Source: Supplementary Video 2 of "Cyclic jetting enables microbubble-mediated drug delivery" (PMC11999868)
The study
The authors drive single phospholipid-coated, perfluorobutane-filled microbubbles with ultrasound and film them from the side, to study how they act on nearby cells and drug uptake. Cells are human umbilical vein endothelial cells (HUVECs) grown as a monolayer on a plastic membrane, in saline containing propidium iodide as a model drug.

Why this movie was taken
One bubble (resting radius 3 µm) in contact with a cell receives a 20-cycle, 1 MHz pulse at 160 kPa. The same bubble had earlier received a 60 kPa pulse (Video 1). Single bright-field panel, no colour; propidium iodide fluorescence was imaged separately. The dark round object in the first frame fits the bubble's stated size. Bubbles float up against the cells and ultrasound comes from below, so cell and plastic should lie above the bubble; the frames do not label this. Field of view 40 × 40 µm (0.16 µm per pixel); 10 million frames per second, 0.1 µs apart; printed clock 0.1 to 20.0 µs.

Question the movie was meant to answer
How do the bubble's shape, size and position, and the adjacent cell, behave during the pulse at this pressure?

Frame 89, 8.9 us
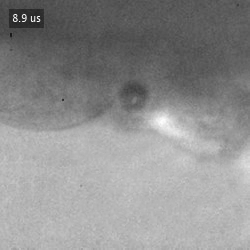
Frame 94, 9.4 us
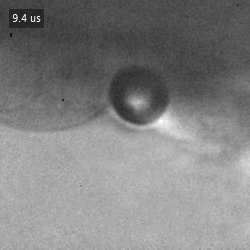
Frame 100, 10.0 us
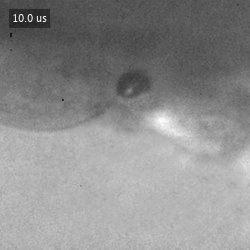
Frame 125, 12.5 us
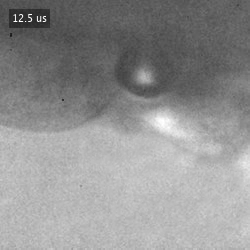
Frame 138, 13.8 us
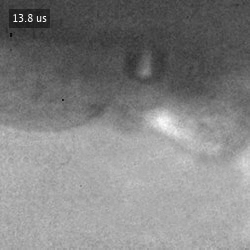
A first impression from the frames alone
Shape distortion may alternate every second acoustic cycle (half-frequency shape mode). Seen: the flattened flank faces away from the rounded cell bulge at 10.0-10.3 us and faces the bulge at 11.4 us, with the light core tilted in opposite senses. From the notes, strong distortion or large cellward shift came at about 8.0, 9.9 and 11.9 us. The rebound near 9.0 us was almost round, and the step near 11 us was smaller (about 1.1 against 1.7 um). Established: parametrically driven bubble surface modes commonly oscillate at half the drive frequency, so lobes and dimples swap every cycle. Inference: a growing half-harmonic mode, not only asymmetry imposed by the cell, may set when and where the bubble folds inward. The notes describe changing directions but never test a two-cycle rhythm.

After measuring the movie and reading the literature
Bubble rocks left-right every second sound cycle
In one sound-driven microbubble pushing into a blood-vessel cell, the sideways kick and cellward step alternated between successive sound cycles for six cycles (6 to 11), and the sideways order then broke at cycle 12; this fits the half-frequency surface wobble that the source paper already gives as the cause of its jets.

What cannot be shown comes first. This is one bubble and six ordered cycles; the sideways order breaks at the seventh, and neither mode identity nor cause can be tested from one side view.

A bubble resting against an endothelial cell is driven at one million cycles per second. The first reader suspected that its distortion swaps sense every second cycle. For a limited time it does. I traced the outline through frame 117. The flattened lower flank faces right at 10.0-10.4 us and left at 11.0-11.4 us, plain in raw frames, and the tilt coefficient reads +0.76, -1.27 and +1.65 pixels in cycles 9 to 11. In cycles 6 to 11 the sideways kicks were +0.28, +0.53, +0.34, +1.15, -0.76 and +1.31 um, and the cellward steps 0.81, 0.67, 1.21, 0.56, 1.97 and 1.42 um. Each series alternates in 5 of 5 comparisons; chance would do this about one time in six per series. The radius hardly period-doubles (0.14 against 7.68 pixels), so this is not mainly a volume subharmonic.

Several results go against a tidy rhythm. At 12.0 us the bubble is kicked rightward, as at 11.0 us. Five of six kicks point right. Power at 0.75 MHz is also substantial in this short window, the tilt index before cycle 9 depends on the window, the 175 kPa movie is mixed, and the 60 kPa pulse shows a weak late hint. Over the matching cycles, however, the 60 kPa pulse has almost no half-frequency sideways motion, and the same measurement recovers both movies labelled by the authors as half-frequency modes: 2 of 4 measured.

The best explanation, at about 75%, is a growing half-harmonic surface mode riding on a steady cellward push, with the cell or plastic adding a rightward bias. It is not shown to set when the bubble folds: the authors mark jets at all six collapses from 7 to 12 us.

The mechanism is not new. The source paper says that half-frequency Faraday modes cause the jets, places this radius in the l=1 class, shows such modes on cells and cites this very sequence for a preferred jet direction. Its Fig. 1d arrows show the reversal and the break. An independent paper describes left-right alternation each period in larger free bubbles. What remains is a measurement of sideways and step-size alternation in one bubble.

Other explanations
(1) Asymmetry imposed by the cell bulge alone: a fixed shape should give the same sense each cycle; the reversal at cycle 10 speaks against it as sole cause, but 5 of the 6 kicks in cycles 6-11, and cycle 12, go rightward, so it plausibly supplies the bias. About 10%. (2) Irregular redirection from jet to jet, ordered by chance: about 17% per kick series under random order, chosen after the fact; the break at cycle 12 favours it, the agreement of two series and the controls oppose it. About 12%. (3) Period-doubled volume oscillation: disfavoured, radius 0.14 px at 0.5 MHz against 7.68. About 1%. (4) Sampling or segmentation artefact: ten frames per drive cycle cannot alias 0.5 MHz, and the tilt reversal is visible in raw frames 102-104 against 111-114. About 2%.

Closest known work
PMC11999868 (opened; nearest, the source): same movie and mechanism, reversal visible in Fig. 1d; what is left is only the measured sideways and step-size alternation in this one bubble and its break at cycle 12. PMC13594964 (opened by keyword passages): mode 3 at half the drive frequency with left- and right-protruding shapes alternating each acoustic period, in larger levitated bubbles at 24 kHz, with no cell, wall or coating. Not opened, search summaries only: PMC13028647 (surface modes of larger free air bubbles, 16.6 kHz) and PMC6863384 (repeated microbubble jetting with sudden translation, 200 kHz).

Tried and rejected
Period-doubled radius: spectrum negligible, though window-dependent index values reach 0.9 px. Tracking after frame 118 failed in two attempts; only the bright core was used. Core long-axis angle: opposite tilts in cycle 10 (-37 to -48 degrees) and in frames 110 and 112, but erratic elsewhere, so not used as a rhythm test. Half-frequency signal at 60 kPa: sign depends on window and setting, kept as an unresolved hint. 175 kPa movie: mixed signs and fragmentation. Video 10: 20 frames only. A lasting alternation through the pulse: came out against, it breaks at cycle 12.

